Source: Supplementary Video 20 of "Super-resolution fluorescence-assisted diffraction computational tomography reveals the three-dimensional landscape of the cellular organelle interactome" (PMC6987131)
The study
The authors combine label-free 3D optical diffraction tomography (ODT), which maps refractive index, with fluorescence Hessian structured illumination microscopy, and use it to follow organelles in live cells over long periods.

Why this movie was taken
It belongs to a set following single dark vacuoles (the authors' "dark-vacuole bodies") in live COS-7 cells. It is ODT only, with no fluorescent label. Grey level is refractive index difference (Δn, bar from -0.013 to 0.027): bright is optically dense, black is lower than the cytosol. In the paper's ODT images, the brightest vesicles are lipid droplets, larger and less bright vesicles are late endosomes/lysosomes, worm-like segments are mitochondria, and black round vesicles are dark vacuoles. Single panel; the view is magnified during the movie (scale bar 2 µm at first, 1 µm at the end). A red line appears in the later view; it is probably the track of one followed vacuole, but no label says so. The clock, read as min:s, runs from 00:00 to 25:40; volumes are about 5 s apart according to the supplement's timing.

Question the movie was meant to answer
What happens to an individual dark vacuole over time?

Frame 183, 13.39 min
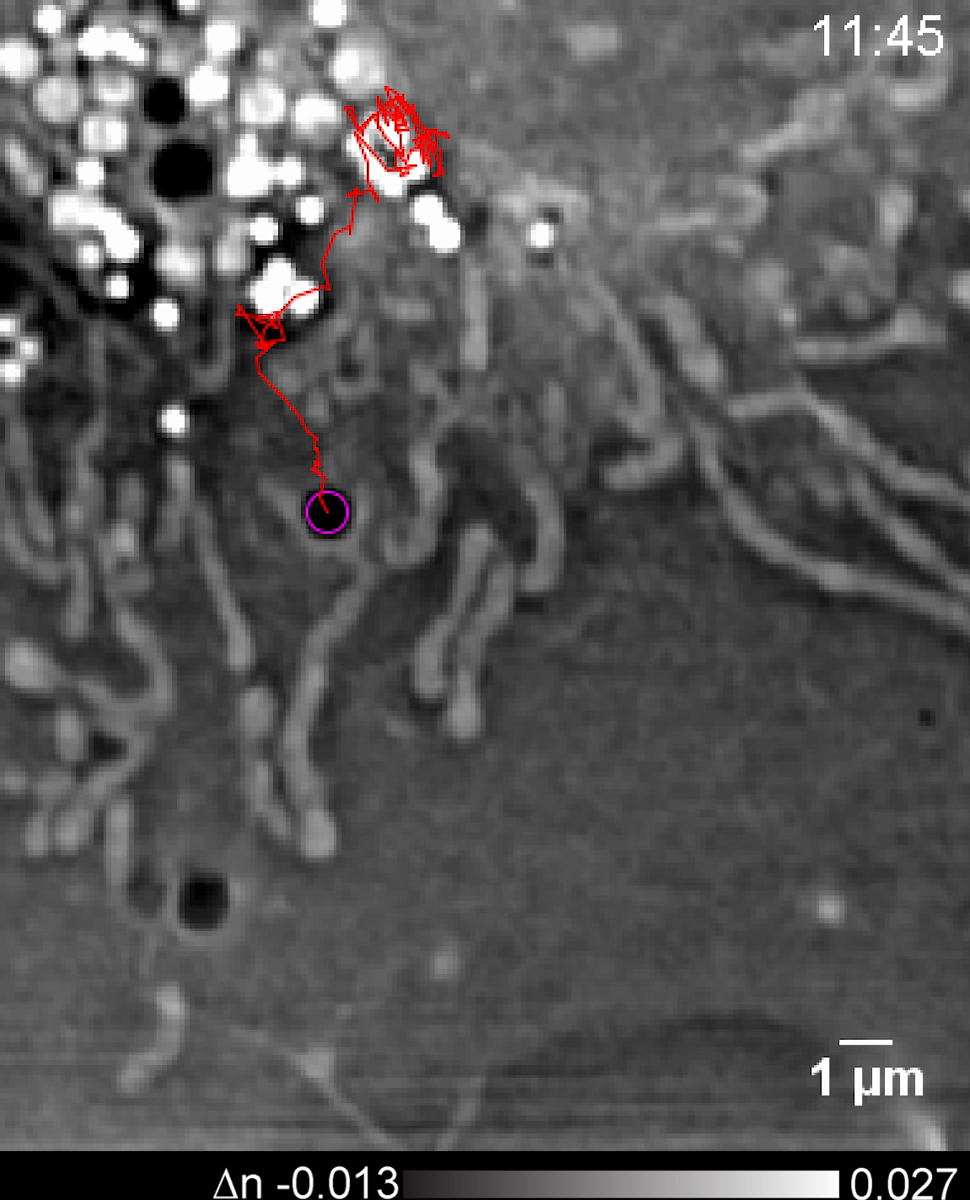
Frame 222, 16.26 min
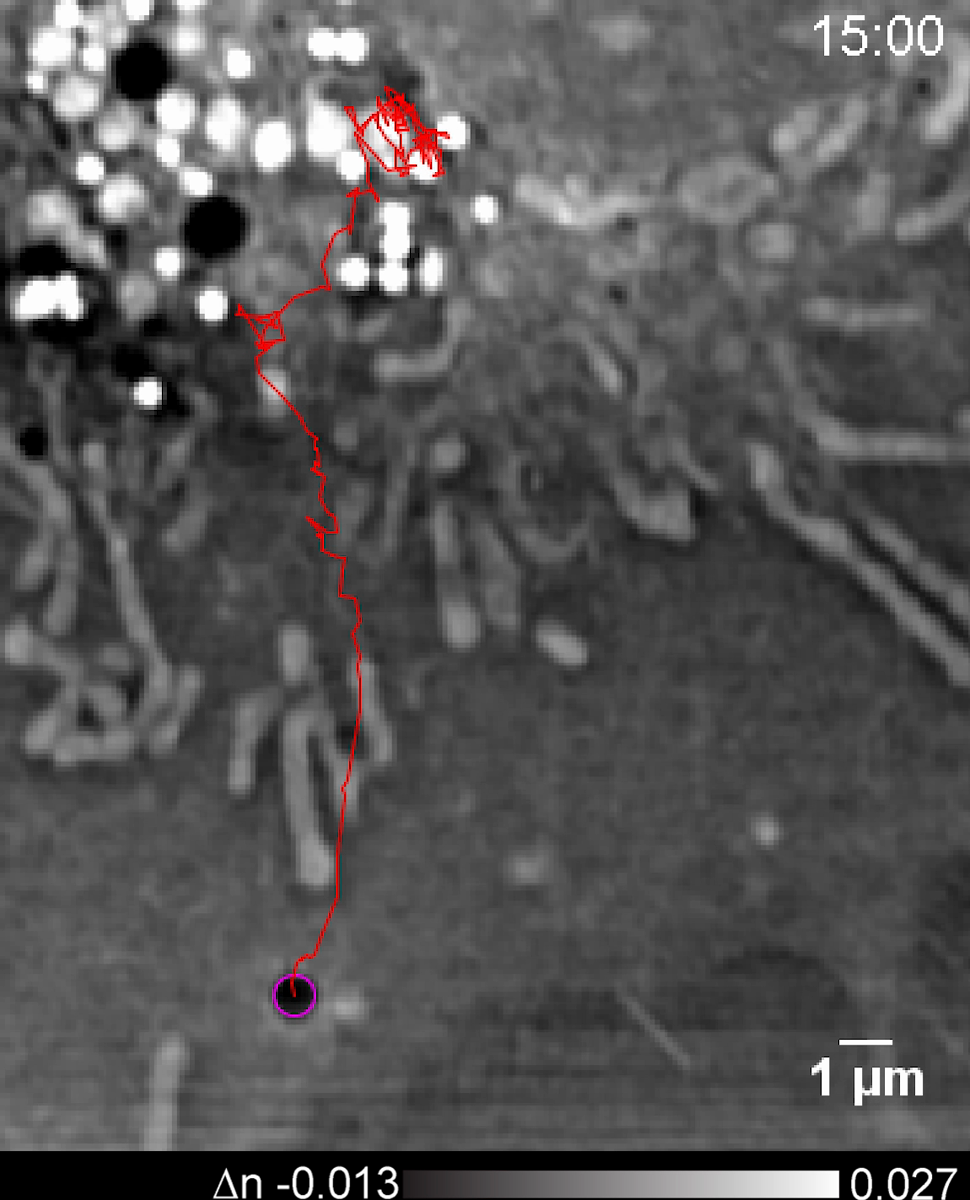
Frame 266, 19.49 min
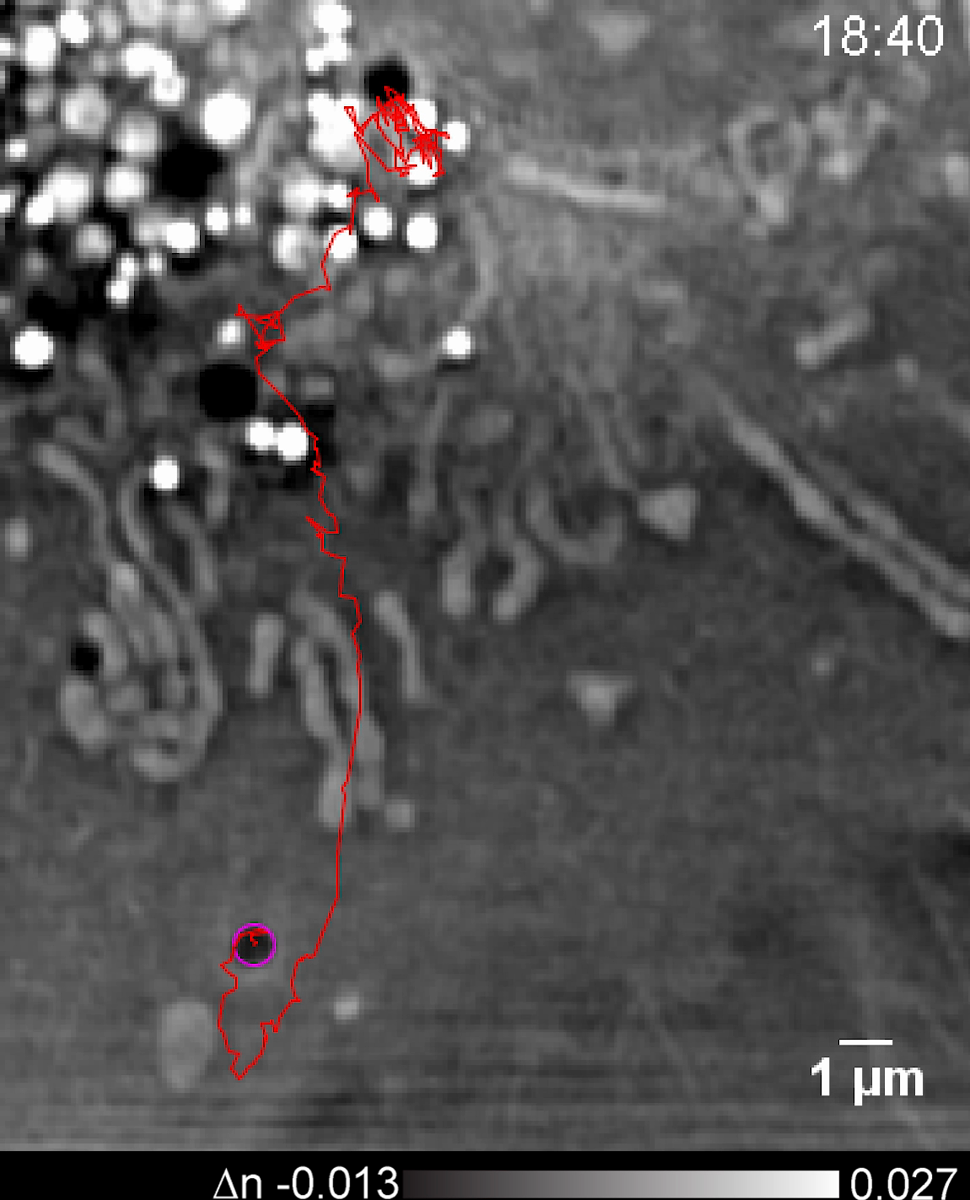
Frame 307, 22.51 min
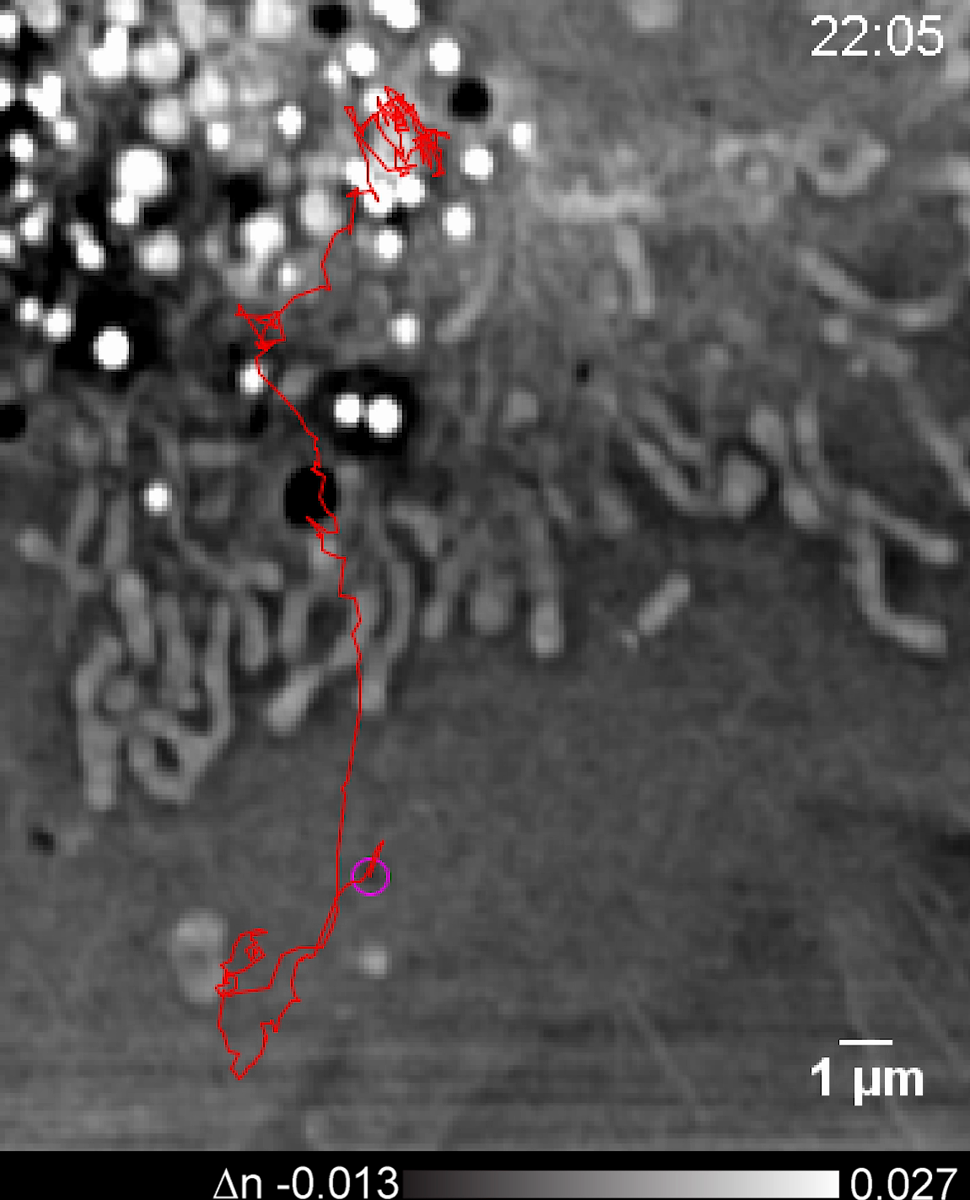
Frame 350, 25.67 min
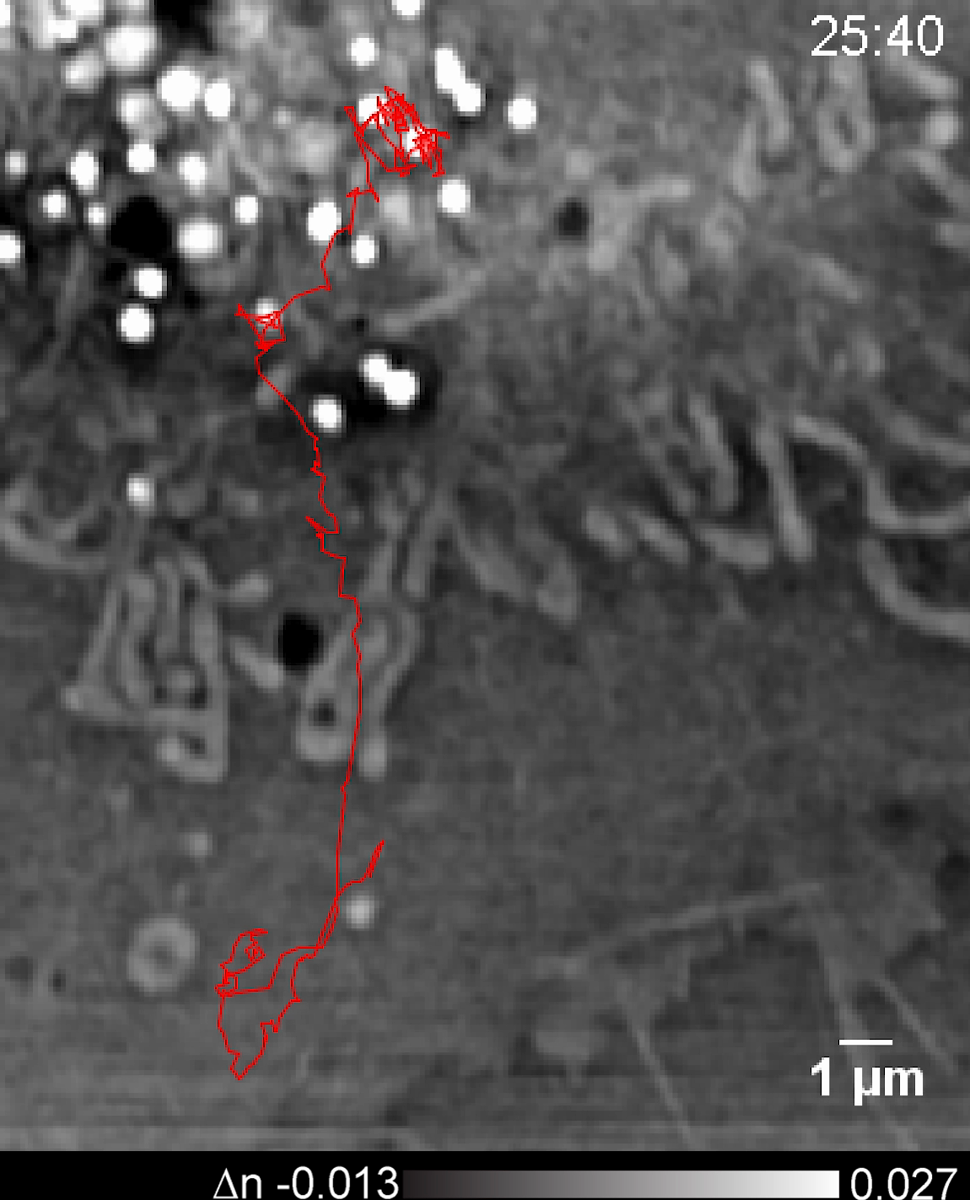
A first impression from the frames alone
One vacuole loses its low-index core over about nine minutes, after its outward run, without bursting or visibly merging. The vacuole keeps a black core through confinement and outward transport. Its core then greys in stages and its outline narrows modestly until no secure body remains. A slow fade argues against a sudden burst. It fits ion and water efflux, replacement of the dilute lumen by denser material, or drift in depth. The brief near-disappearance around 20:40 to 21:00 with partial recovery shows that depth contributes, but the earlier decline and narrowing are steadier. If the loss is real, this is a label-free record of a watery organelle emptying, a fate the background does not state.

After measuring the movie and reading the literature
A watery vacuole fades slowly while still moving
In one live cell, one watery bubble fades in stages over about eight to nine minutes and still moves about two to three micrometres after most of its contrast is gone; the source paper already shows such a fade and reads it as collapse into the cell surface.

The test that would decide the matter, following the vacuole through all z planes, cannot be run: the movie gives one plane. What follows concerns one tracked vacuole in one cell.

The fade is real. The core is too dark for the display until about 15:00. After that, fitted contrast falls from about 160 grey levels (extrapolated) to 82 by about 20:00 and 32 by 22:15, and fitted in-plane deficit by about 90%. It is not smooth: contrast nearly halves in 10 s at 20:30-20:40 and partly recovers at 21:10-21:15. Narrowing is weak once clipping is allowed for, and falling background inflates the contrast loss. The authors' mark ends at 22:15; a very faint spot lingers to about 23:20-23:30.

One body is seen through the step. Afterwards it moves 2.9 µm in the image by frame 308, or 1.7-2.5 µm relative to a granule and a mitochondrial ring that also move. So it is still a separate moving spot with roughly 30% of its extrapolated contrast. This sits poorly with a vacuole already flattened at a fixed site, but does not exclude attachment to or leakage through moving membrane.

A granule shows no decline from frame 282 on; earlier its trace is unreliable. One other small vacuole greys over about four minutes beside a larger one that is still dark at frames 203-208; but the larger one also greyed briefly and recovered, showing that depth or deformation can mimic part of a fade. Gradual greying occurs in 2 of 3 other movies: Video 19, where the vacuole then turns bright (a rough trace), and Video 21, where core grey rises from 10 to 42 but the vacuole is still visible at the end. Full loss without brightening was found in 0 of 3 as a gradual event. In Video 17, one large peripheral vacuole is lost in one 5-s interval, locally and without a splice.

The source paper already reports this: 23 of 26 vacuoles 'collapsed into the plasma membrane', citing this movie, with shallower profiles plotted in Fig. 5e. I could not match its clock to the movie.

Mechanism is untested. Efflux-driven shrinkage is established for macrophage macropinosomes, but needs acidification, and these vacuoles are reported neutral. Emptying, shrinkage below the poor axial resolution, depth movement and slow leakage are not separated.

Verdict: ordinary for this paper; the observation is confirmed, the emptying interpretation only partly supported. What remains is a doubt about the word 'collapse' for one vacuole, testable in the authors' existing volumes.

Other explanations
1. Movement of this vacuole in depth as the main cause: about 20%. For: recovery at 21:10, the neighbour's temporary greying, poor axial resolution. Against: net decline over 8-9 min with no return. A stable granule excludes only shared focus drift, and only after frame 282.
2. Slow collapse or leak into the plasma membrane, the authors' reading: about 25%. For: very thin cytoplasm; authors count 23 of 26. Against: it keeps moving when faint, although a body attached to or leaking through moving surface membrane could also move. In Video 17 one large peripheral vacuole is lost in one 5-s interval; the change is local, not a splice or plane switch (far-side frame difference 5.9 then 5.8, vacuole side 8.0 then 11.4). That is 1 vacuole of another kind and does not show how small ones fuse.
3. Denser lumen, turning into a late endosome/lysosome: about 5%. Video 19 does this; here no bright body follows before the movie ends.
4. Identity switch, display scaling or whole-field fading: below 5%.

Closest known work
PMC6987131 (source, opened): same movie and kind of fade, plotted in Fig. 5e; differs in calling the end collapse/fusion. PMC9203271 (passages opened): macrophage macropinosomes shrink through Na+ and Cl- efflux with water; same in gradual loss from a fluid vacuole; different in cell type, fluorescence readout, channel tests, and need for luminal acidification, whereas dark vacuoles are reported neutral. PMC9630563 (passages opened): review of that shrinkage. PMC10669708 (search listing only): ODT/Raman of vacuoles in senescent engulfing cells. What is left as new: only that this 1 vacuole is still a separate moving spot when faint.

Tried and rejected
Travel of 4.5 µm 'after most contrast was gone': withdrawn; corrected for the start frame and shared motion to 1.7-2.5 µm (2.7-3.4 with the last mark). Narrowing from unclipped fits: mostly not kept after allowing for clipping. Granule as a focus control for the whole fade: kept only from frame 282. Early part (9:00-10:00) of the automatic trace of the small untracked vacuole: position jumps between the two vacuoles are likely, so only 10:00 on is used. Apparent vanishing of the larger neighbour: it left the search window and was still black in the frames. Video 17 loss as a splice or plane switch: tested, not supported. Video 19 core grey is not monotonic (46 at frame 102, 2 at 114, 19 at 126, 43 at 138), so that repeat is rough. Fig. 5e clock match: failed.

